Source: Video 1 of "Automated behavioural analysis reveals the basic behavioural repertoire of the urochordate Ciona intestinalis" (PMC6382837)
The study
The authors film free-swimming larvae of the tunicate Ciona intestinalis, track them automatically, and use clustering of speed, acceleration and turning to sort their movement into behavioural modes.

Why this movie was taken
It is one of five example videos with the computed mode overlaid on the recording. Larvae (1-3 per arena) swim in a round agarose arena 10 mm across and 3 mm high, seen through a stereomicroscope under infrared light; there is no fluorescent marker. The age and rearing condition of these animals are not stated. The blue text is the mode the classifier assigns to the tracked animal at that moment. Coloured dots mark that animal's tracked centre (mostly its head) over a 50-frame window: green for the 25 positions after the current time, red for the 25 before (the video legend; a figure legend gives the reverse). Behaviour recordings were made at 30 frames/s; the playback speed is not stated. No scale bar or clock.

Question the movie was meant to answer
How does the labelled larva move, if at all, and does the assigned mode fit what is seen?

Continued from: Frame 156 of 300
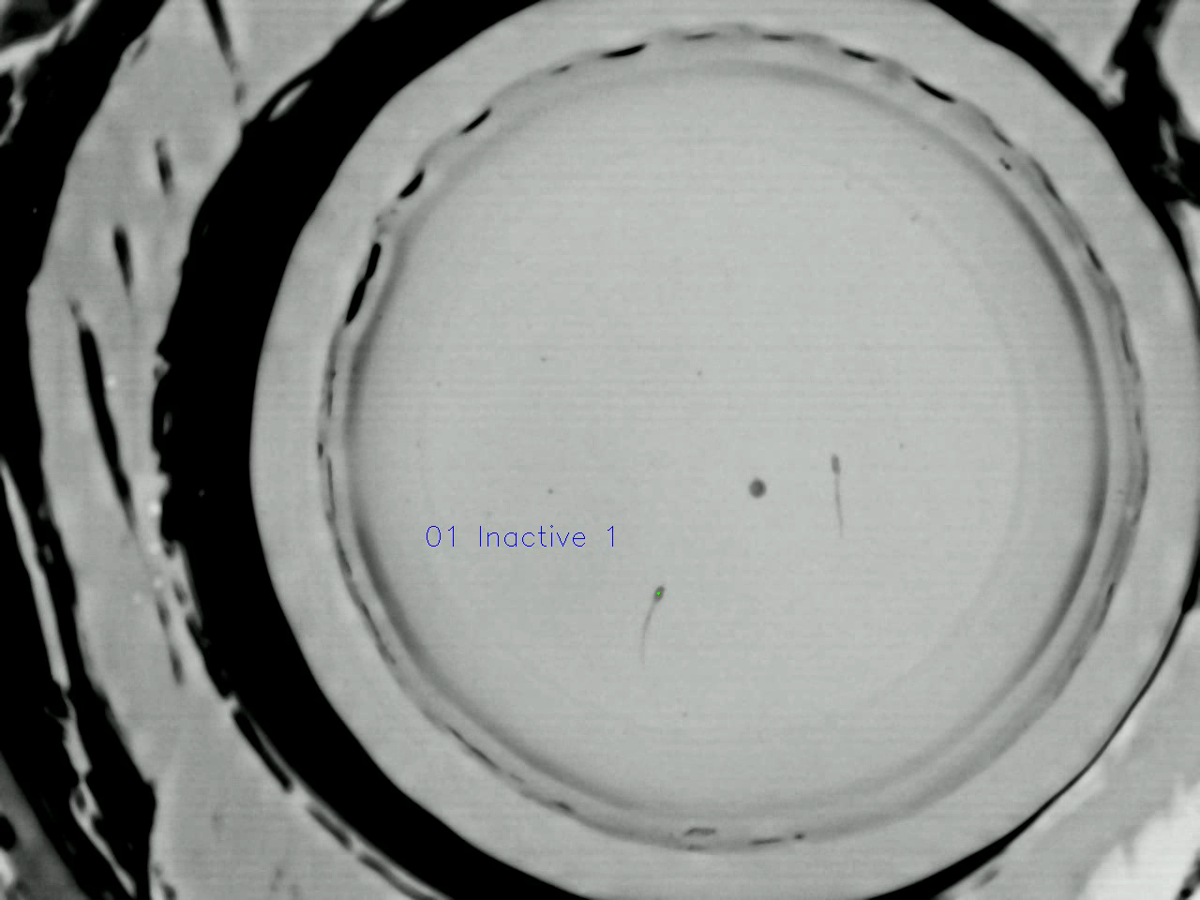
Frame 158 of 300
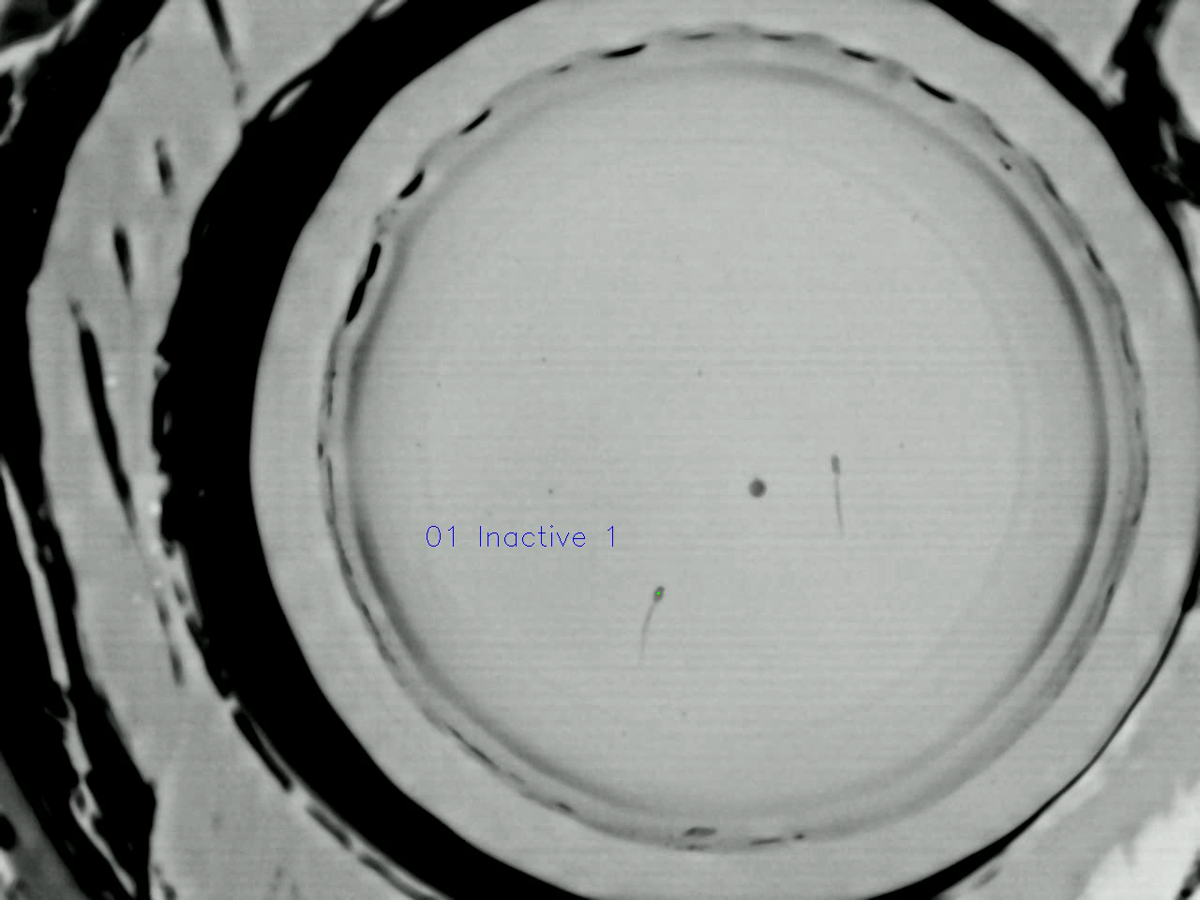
The tracked larva remains at rest across two recording intervals, about 0.07 s at 30 frames/s. Its trunk holds its place and heading, and its tail keeps essentially the same shallow curve in each consecutive frame; slight differences at the faint tail tip are no larger than frame-to-frame flicker. Even this short span would cover a good part of a typical Ciona tail-beat cycle, so active swimming should have visibly changed the bend. The motor ganglion is therefore probably still not driving a swim stroke.

The second larva is also still. "Inactive" continues to fit, but so brief a stretch does not help separate free rest from papillar attachment or inability to swim.

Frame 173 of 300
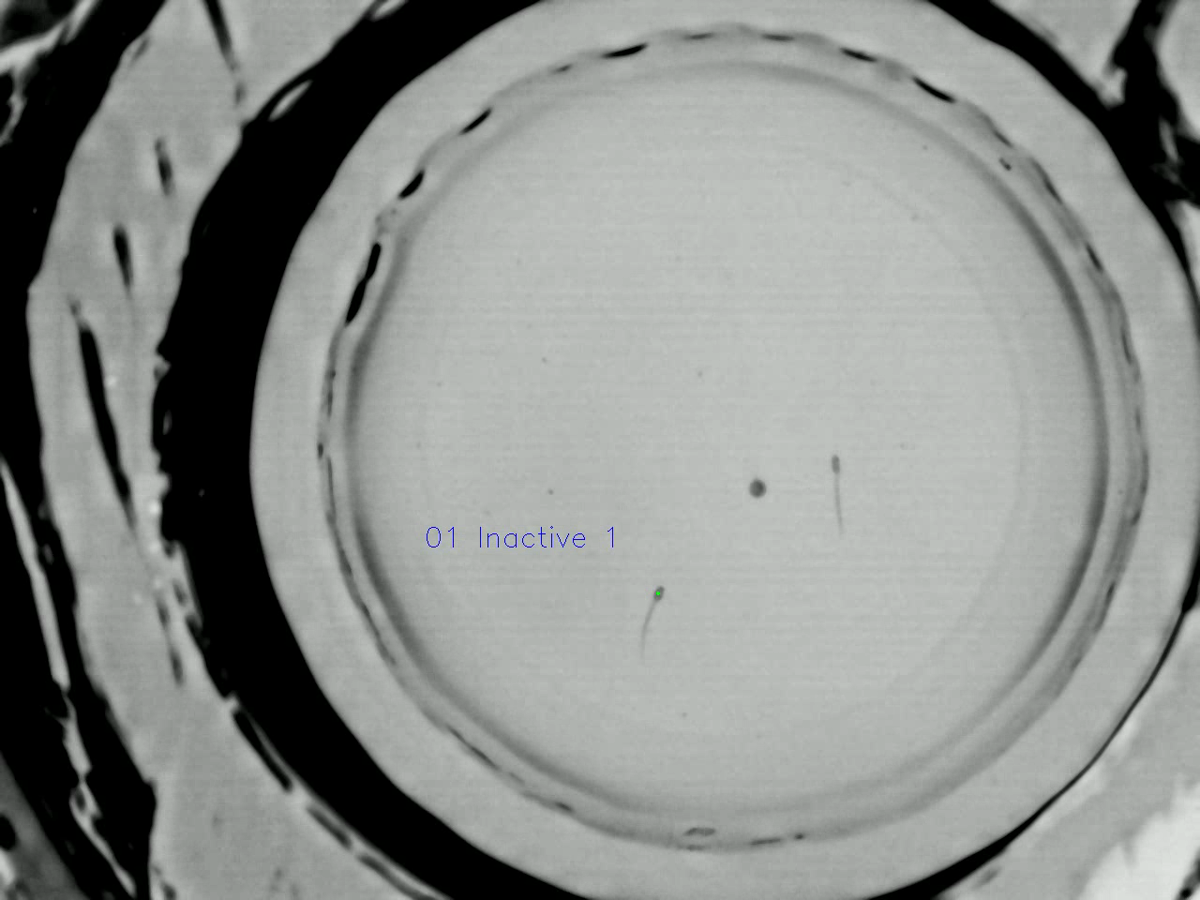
The tracked larva makes no swim stroke for another 0.5 s of recording (at 30 frames/s), bringing the observed pause to about 5.7 s. Its tail returns the same shallow curve in each consecutive frame, and its trunk creeps on by only about 4 µm. Sustained beating should have pushed an unattached trunk forward or rocked it, and neither appears, so the motor ganglion is probably still not driving a swim bout. An attached larva could beat without travelling, but its tail would then be expected to show varied bends or blur.

The second larva also makes no stroke and goes on turning very slowly, by a degree or so. "Inactive" still fits the movement, while the cause of the stillness remains open.

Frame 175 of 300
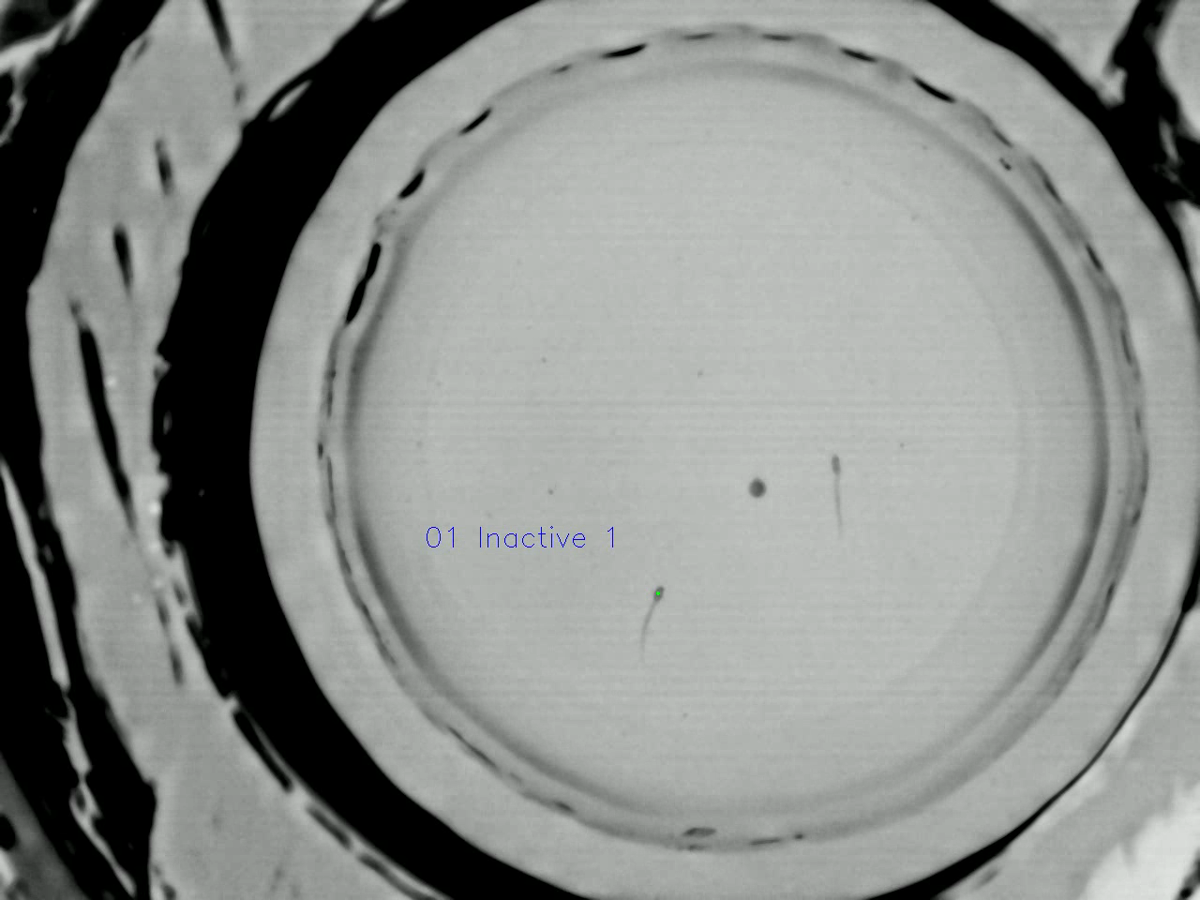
The tracked larva remains at rest over two more recording intervals, about 0.07 s at 30 frames/s. Its trunk keeps its place and heading, and its tail holds the same shallow curve in each consecutive frame, so the motor ganglion is probably still not driving the tail muscle into a stroke. Because no recorded frame is skipped here, a regular beat caught repeatedly at the same phase is unlikely in this stretch, unless it ran close to the recording rate.

The second larva is also still. "Inactive" continues to fit, but this moment adds almost nothing to the length of the pause, now about 5.8 s, and cannot separate free rest from papillar attachment or inability to swim.

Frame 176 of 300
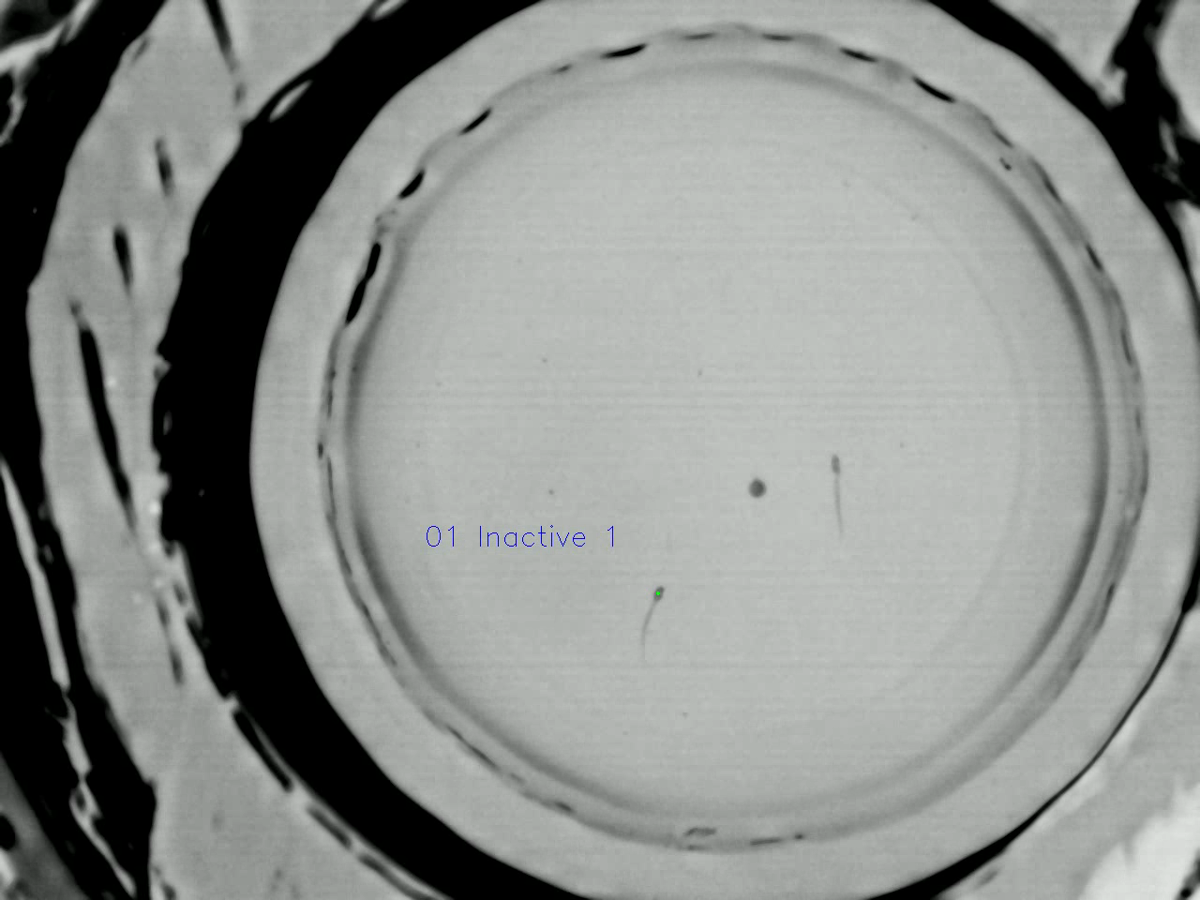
The tracked larva remains at rest: across a single recording interval, about 0.03 s at 30 frames/s, its trunk keeps its place and heading and its tail keeps the same shallow curve, with the faint tip differing by no more than frame-to-frame flicker. A typical Ciona tail beat would cover an appreciable part of its cycle in this time, so the unchanged bend fits a motor ganglion that is probably still not driving a stroke, though one interval alone is weak evidence. The second larva is also still.

"Inactive" continues to fit, and the observed pause stays at about 5.8 s. So brief a step cannot show whether the larva is resting freely, attached by its papillae or unable to swim.

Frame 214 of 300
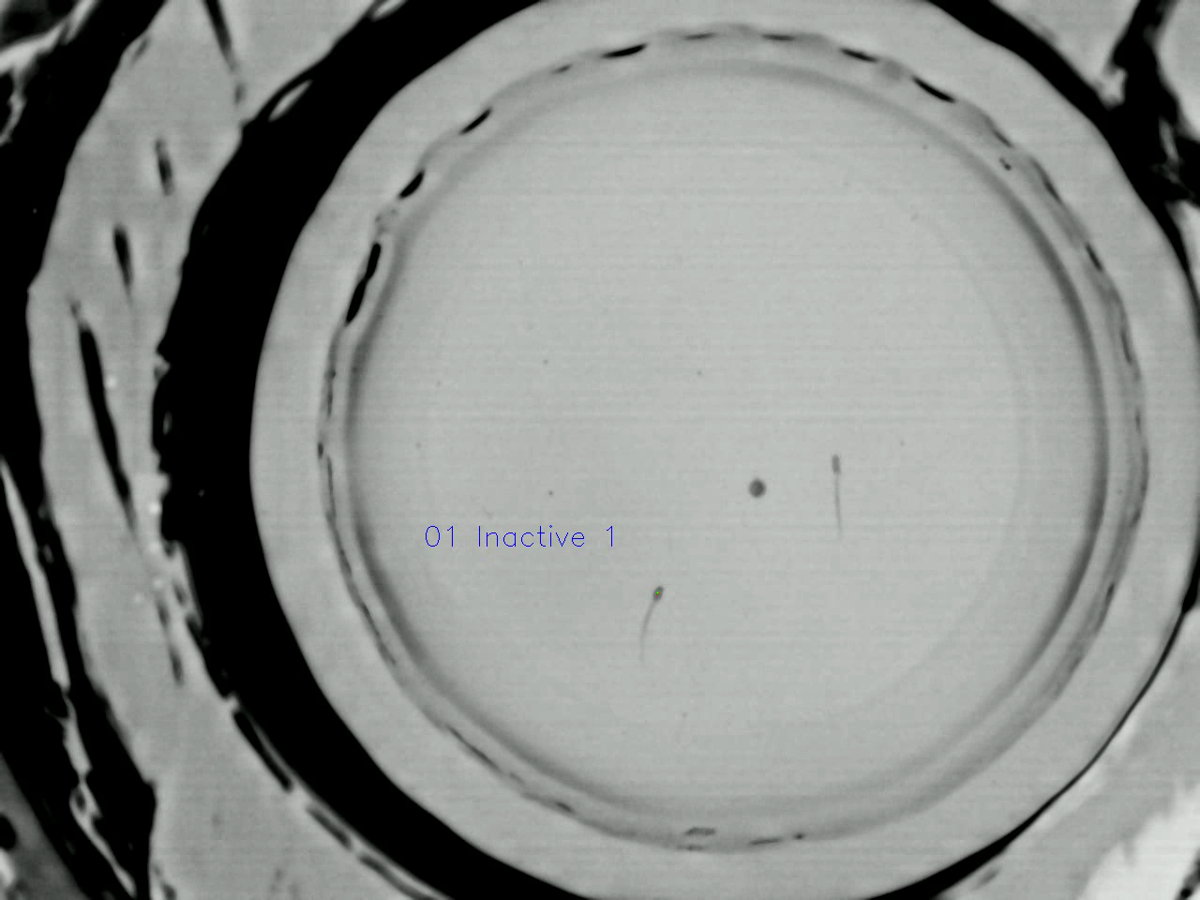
The tracked larva makes no swim stroke for about another 1.3 s of recording (at 30 frames/s), taking the observed pause to about 7 s. Its tail returns the same shallow curve in every recorded frame, so the motor ganglion is probably still not driving a swim bout. Its trunk creeps sideways by about another 10 µm, making almost 60 µm since the start, while its tail has swung round by only about 4° in all.

This gradual drift and rotation suggest that the body is free to be moved by the water, either suspended or resting only loosely on the floor, and they make a firm hold by the papillae less likely. The second larva turns by about another degree, its tail end swinging while its trunk nearly stops, so it too is probably carried passively. "Inactive" still fits the movement, while rest and inability to swim remain unresolved.

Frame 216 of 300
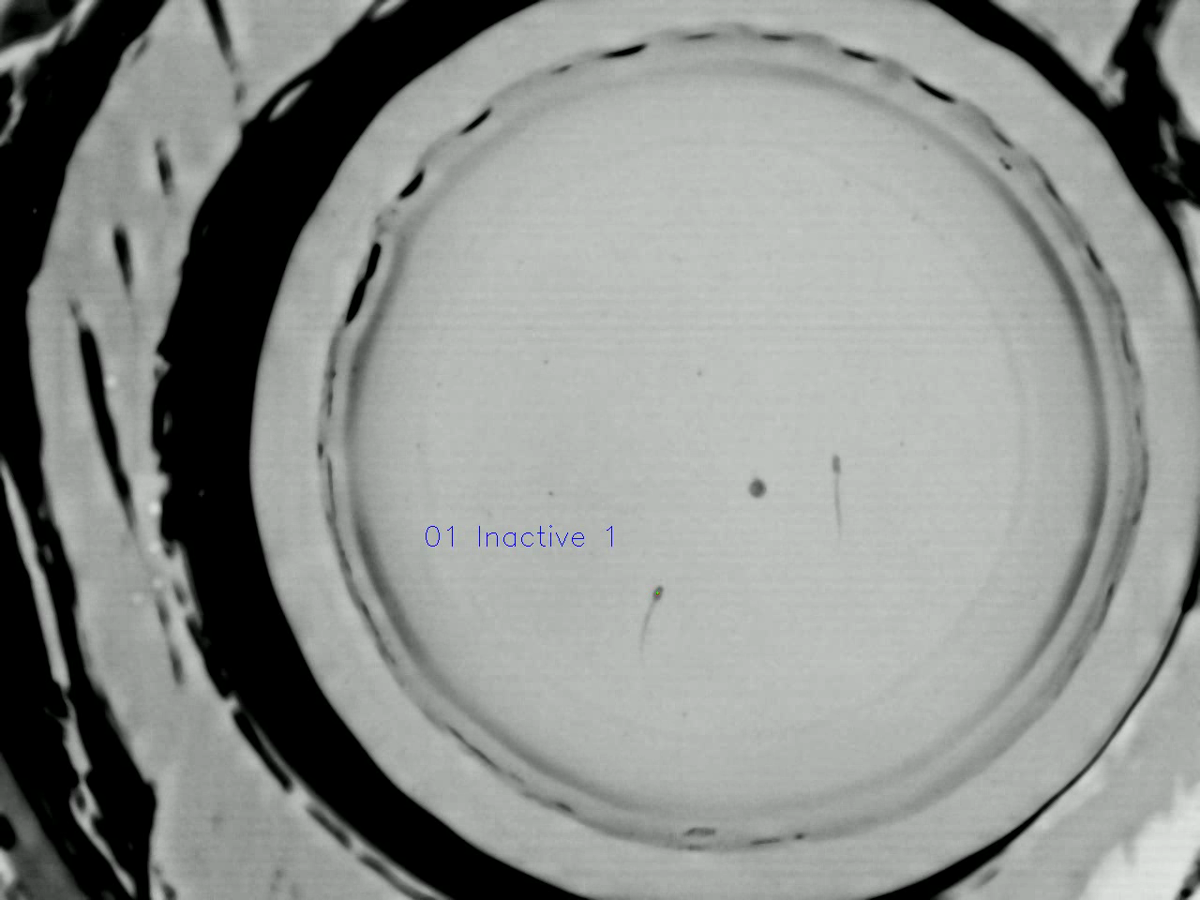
The tracked larva remains at rest over two more recording intervals, about 0.07 s at 30 frames/s. Its trunk keeps its place and heading, and its tail keeps the same shallow curve in each consecutive frame. The faint tail tip looks slightly shorter at the end, but this is within its frame-to-frame flicker in contrast, so it is not evidence of a twitch or of tail shortening. The motor ganglion is therefore probably still not driving the tail muscle into a swim stroke.

The second larva is also still. "Inactive" continues to fit, with the observed pause now just over 7 s, but so short a stretch does not help separate free rest from papillar attachment or inability to swim.

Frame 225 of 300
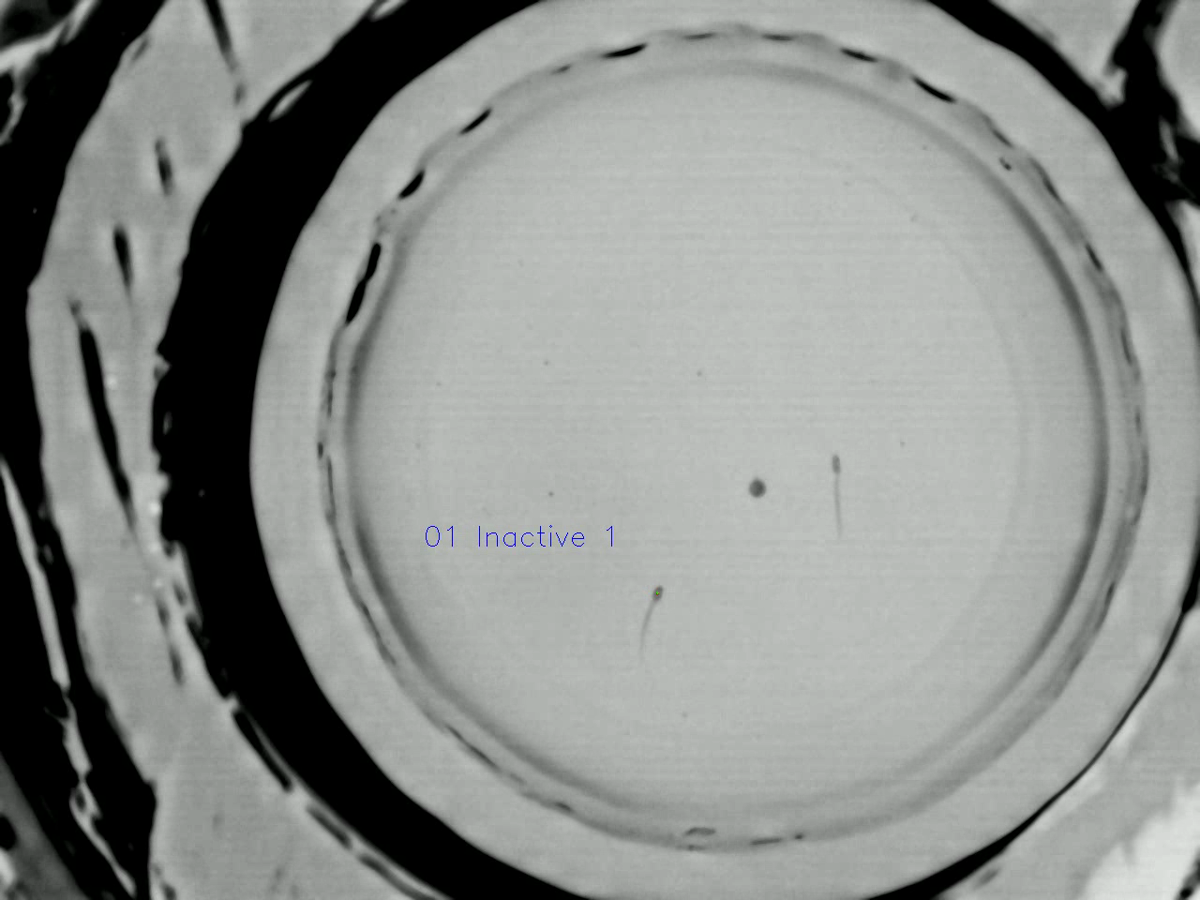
The tracked larva stays at rest for another 0.3 s of recording (at 30 frames/s), bringing the observed pause to about 7.5 s. Its trunk moves only about 2 µm, and its tail shows the same shallow curve in every recorded frame. Swimming Ciona would generally complete several tail beats in this time, so the motor ganglion is probably still not driving a swim bout.

The faint tail tip, which looked slightly shorter at the last note, is again visible to about its earlier length. This supports the reading that it had only faded into the background, and argues against a twitch or the start of tail regression, which would not reverse. The second larva also holds its position and posture. "Inactive" still fits, but so short a stretch does not separate rest from inability to swim.

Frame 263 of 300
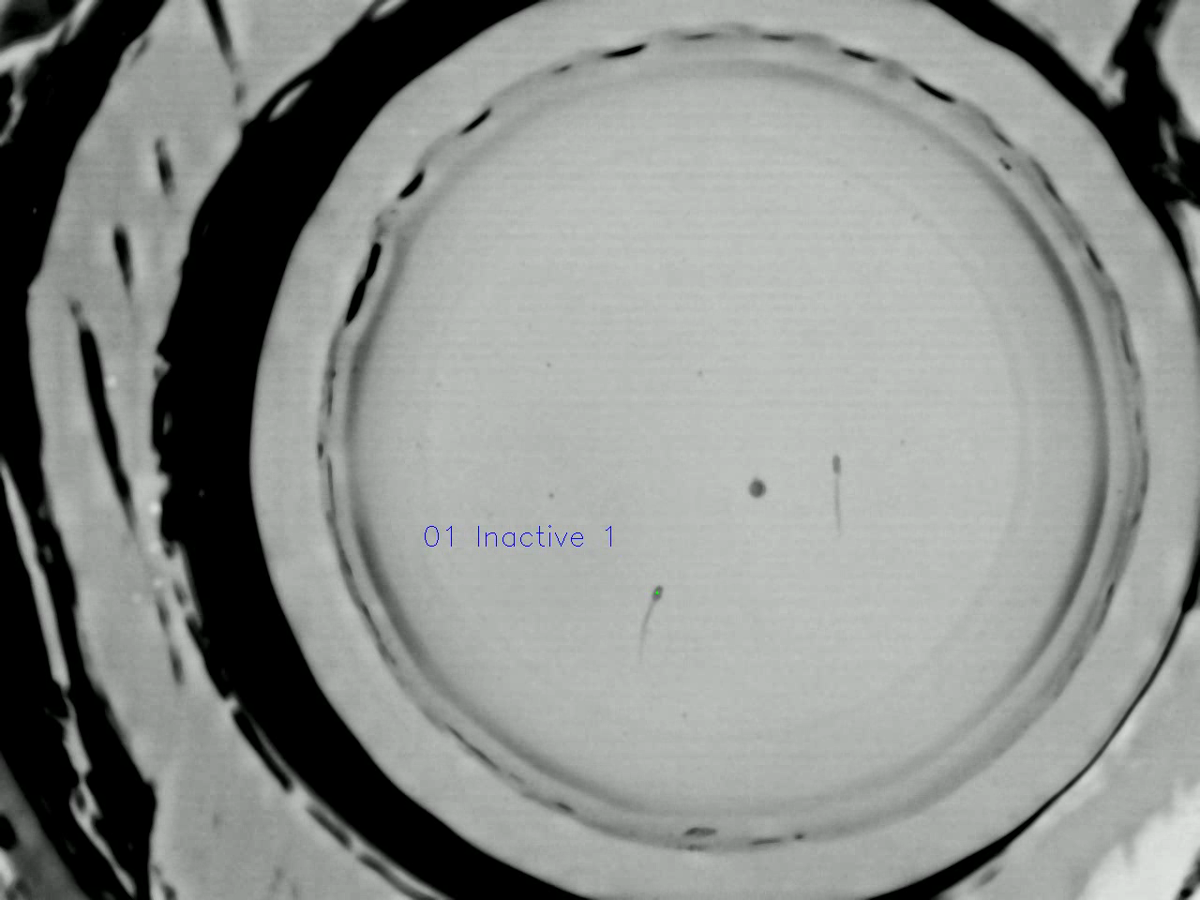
The tracked larva makes no swim stroke for about another 1.3 s of recording (at 30 frames/s), so the pause now reaches about 8.7 s. Its tail shows the same shallow curve in every recorded frame, so the motor ganglion is probably still not driving a swim bout. Its trunk now creeps by only about 3 µm, a third or less of its shift over earlier intervals of this length; this slowing without any change of posture fits drift that is weakening better than a change in the animal's own effort.

The second larva goes on turning, by another degree or two, without a stroke. Its tail tip looks slightly shorter now, but the faint tip's visible length varies with contrast, so this is not evidence of a twitch or tail regression. "Inactive" still fits the tracked animal, and its longer stillness makes a momentary gap between strokes even less likely, but does not separate rest from inability to swim.

